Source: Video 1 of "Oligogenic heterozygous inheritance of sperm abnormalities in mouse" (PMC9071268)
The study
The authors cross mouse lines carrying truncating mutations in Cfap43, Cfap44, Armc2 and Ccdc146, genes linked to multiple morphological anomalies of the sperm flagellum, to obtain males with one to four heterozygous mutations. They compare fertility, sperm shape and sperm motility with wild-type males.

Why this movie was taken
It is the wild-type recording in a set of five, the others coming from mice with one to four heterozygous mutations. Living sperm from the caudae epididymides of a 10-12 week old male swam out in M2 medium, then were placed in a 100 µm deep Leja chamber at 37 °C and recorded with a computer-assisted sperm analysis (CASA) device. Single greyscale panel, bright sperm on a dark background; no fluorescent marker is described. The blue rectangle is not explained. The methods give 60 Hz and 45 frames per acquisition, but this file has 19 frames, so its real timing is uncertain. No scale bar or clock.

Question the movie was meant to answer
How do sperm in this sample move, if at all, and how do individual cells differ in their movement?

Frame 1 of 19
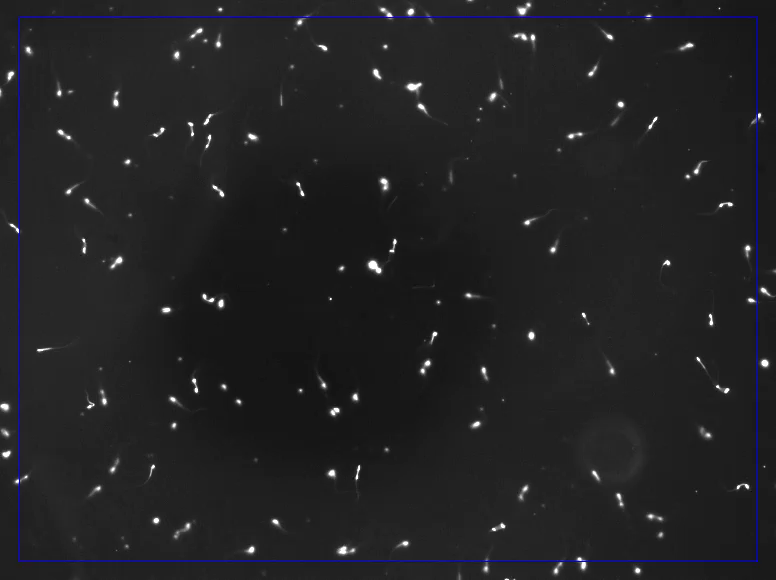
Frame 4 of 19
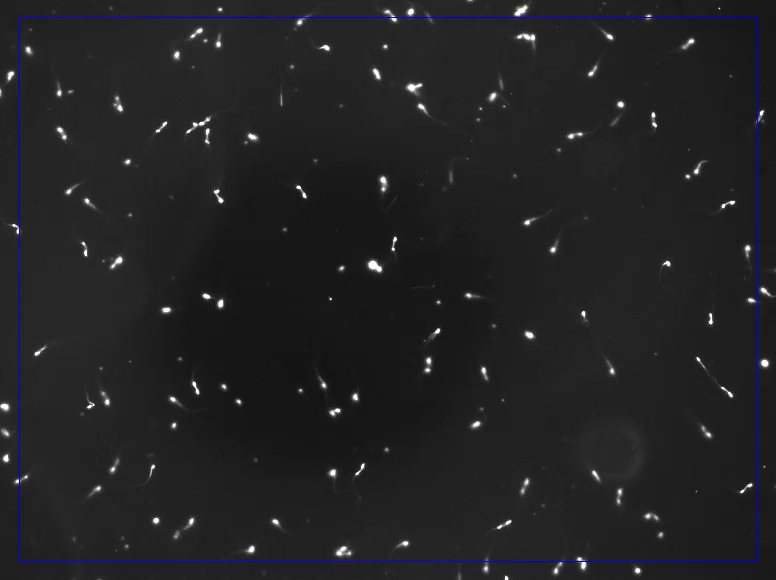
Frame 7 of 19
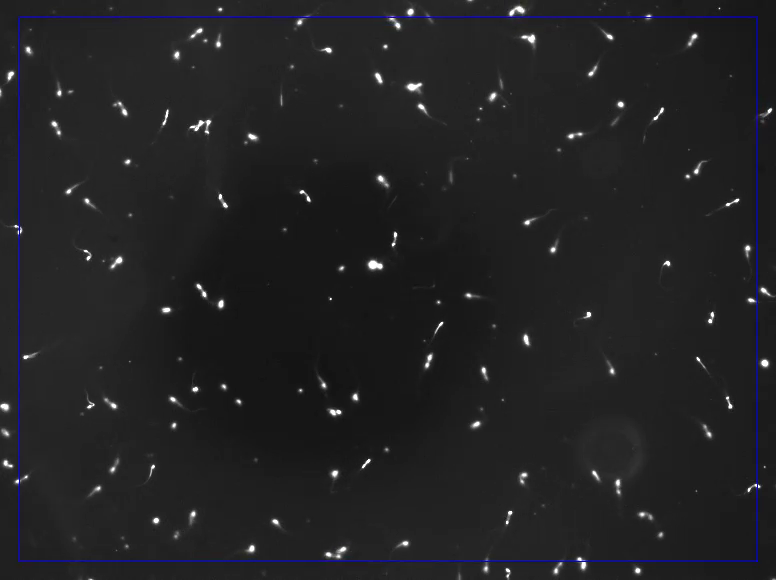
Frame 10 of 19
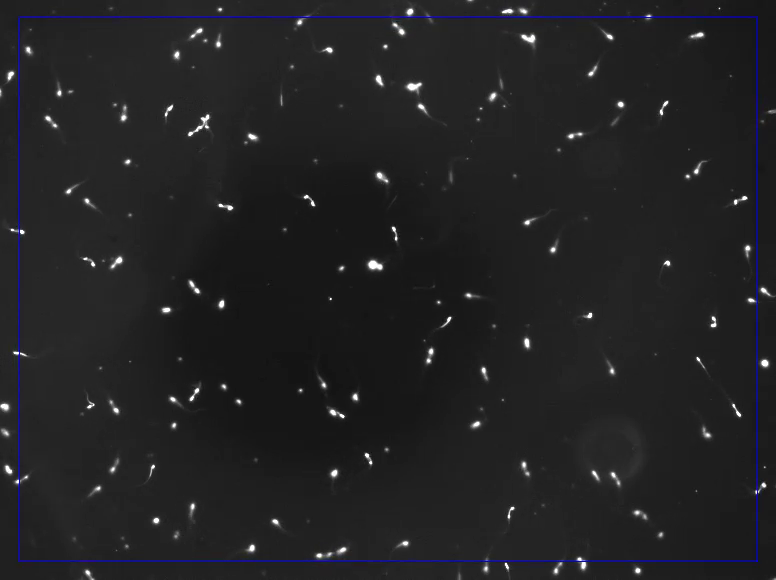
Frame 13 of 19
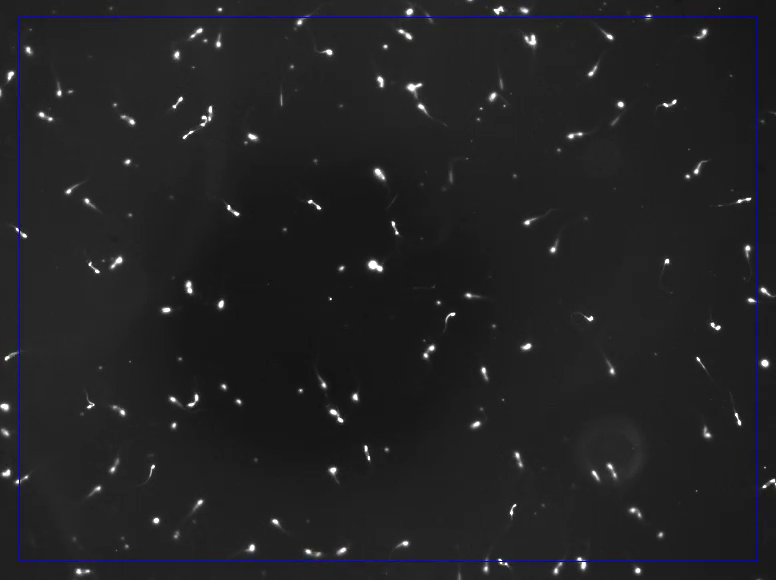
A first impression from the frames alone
A second bright body behind the head goes with motility. Seen: most beating sperm carry a compact second bright spot behind the head, and the flagellum between the two spots bends. Most fixed sperm show a single spot; by the notes' count it is present in about 60-75% of movers and 15% of fixed cells. Established: cytoplasmic droplets sit along or at the end of the mouse midpiece, and work cited in the notes links their presence to motility in epididymal sperm. Inference: the spot may be a droplet and so mark a more motile class. Alternatively it may be scatter from a midpiece turned flat to the focal plane, and swimmers may simply lie flatter than stuck cells. The background does not mention it.

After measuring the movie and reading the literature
Swimming mouse sperm mostly carry a tail blob
In this recording 25 of 31 swimming mouse sperm, but only 9 of 55 stuck objects, show a second bright blob behind the head; it is probably the leftover cytoplasmic droplet already reported to go with motility, though no marker tested that.

Two limits come first. No marker or high-magnification view shows what the bright body is, and no test here can say whether it causes movement. What can be tested is whether it goes with swimming, and it does.

In Video 1 an automated two-peak test found the second body in 25 of 31 swimmers and 9 of 55 fixed objects. Scoring shuffled single-frame crops with labels hidden gave a clear spot in 22 of 31 swimmers and 5 of 56 fixed objects; counting unclear cells against the claim still leaves 22/31 versus 7/30, p=3e-4. There is no drift or frame repeat.

The first reader's refutation test was a spot that comes and goes in one cell. It does not: 25 swimmers show it in at least 79% of frames and the other six almost never. Nor does it need a bent tail: spot-bearing swimmers show it in 288 of 304 straight frames.

Focus is the serious rival. Swimmers are sharper than fixed cells. Matching for sharpness leaves the link significant overall (p=0.008 in Video 1; p=0.004 in the others pooled), but the sharpest third of Video 1 shows almost no difference (14/16 versus 3/4) and the middle third of the other movies goes the other way (3/8 versus 32/65). Part of the contrast is therefore optical.

All four heterozygous recordings show the same direction, but less strongly among elongated objects: Video 4 is then not significant, and in Videos 3 and 5 more than half of elongated fixed objects also have a second peak. The body is enriched on swimmers, not exclusive to them. With one recording per genotype, no genotype effect can be judged.

Identity is inferred. The body sits 9-10 pixels behind the head, at most roughly 19-24 micrometres if visible sperm length is used as a ruler. That is about where the midpiece ends and where cytoplasmic droplets usually sit in mouse epididymal sperm. I put a droplet at about 80%.

The source paper does not mention droplets; it measured motility on populations and morphology on washed, dried, stained smears. The association itself is in print: PMC3796460 reports vigorous motility with droplets and none without, and also that droplet-free sperm are less often membrane-intact. PMC10444883 restates the rule. In ejaculated boar sperm the sign is opposite. What remains new is small: a known association visible, cell by cell, in routine CASA files.

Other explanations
1. Flat or in-focus midpiece scatter, about 12% as main cause, and certainly a contributor. For: swimmers are sharper; little or no gap in some strata. Against: association survives overall stratification; all-or-none over 19 frames in Video 1; 23 fixed Video 1 cells with a visible tail lack it. True tilt and depth could not be measured.
2. Scatter from a bend, about 3%. For: present in all 31/31 bent frames; folded cells exist in V2-5. Against: 288/304 straight frames of spot-bearing swimmers (these cells were selected for having the spot, all swimmers 289/378).
3. Paired cells or debris, about 3%. Against: constant spacing and frequency in swimmers; may explain some static doublets.
4. Detector, tracking or compression artefact, about 2%. Against: masked scoring agrees; no drift or duplicates. It does misread a few fixed cells.

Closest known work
PMC3796460 (opened), mouse: droplets commonest at the midpiece-principal piece junction; 30-45% of epididymal sperm lack them; droplet-bearing sperm developed vigorous progressive motility in medium, droplet-free ones were completely immotile (videos cited, not viewed). Same association. Differs: phase contrast and markers, not low-power CASA; more absolute than here (6/31 swimmers without a detected spot).
PMC10444883 (opened), mouse Sypl1 knockout: states motile epididymal sperm predominantly possess droplets and those without are rarely motile, citing earlier work.
PMC9759538 (opened), ejaculated boar sperm: droplet-bearing cells under-represented among fast linear swimmers, opposite sign.
PMC4554921 (abstract only): rat droplet composition.
Left as new: only the per-cell reading from routine CASA files and its presence in four multi-mutant-series recordings.

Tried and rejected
Faster swimming with the spot: not shown; Video 1 positional spread 10.9 px median with it, 3.0-13.3 px in six cells without. Genotype trend: not claimed, one recording each. Exact scale: rejected, tail tips fade. Focus as the full explanation: not sufficient overall, but it explains part. Bend as the cause: rejected. Wigglers kept separate: many merged or folded. Ring-like second spots in a few V2-5 crops (33, 106, 107, 118, 174) may be swollen droplets or tight loops; not resolved and not used as evidence.

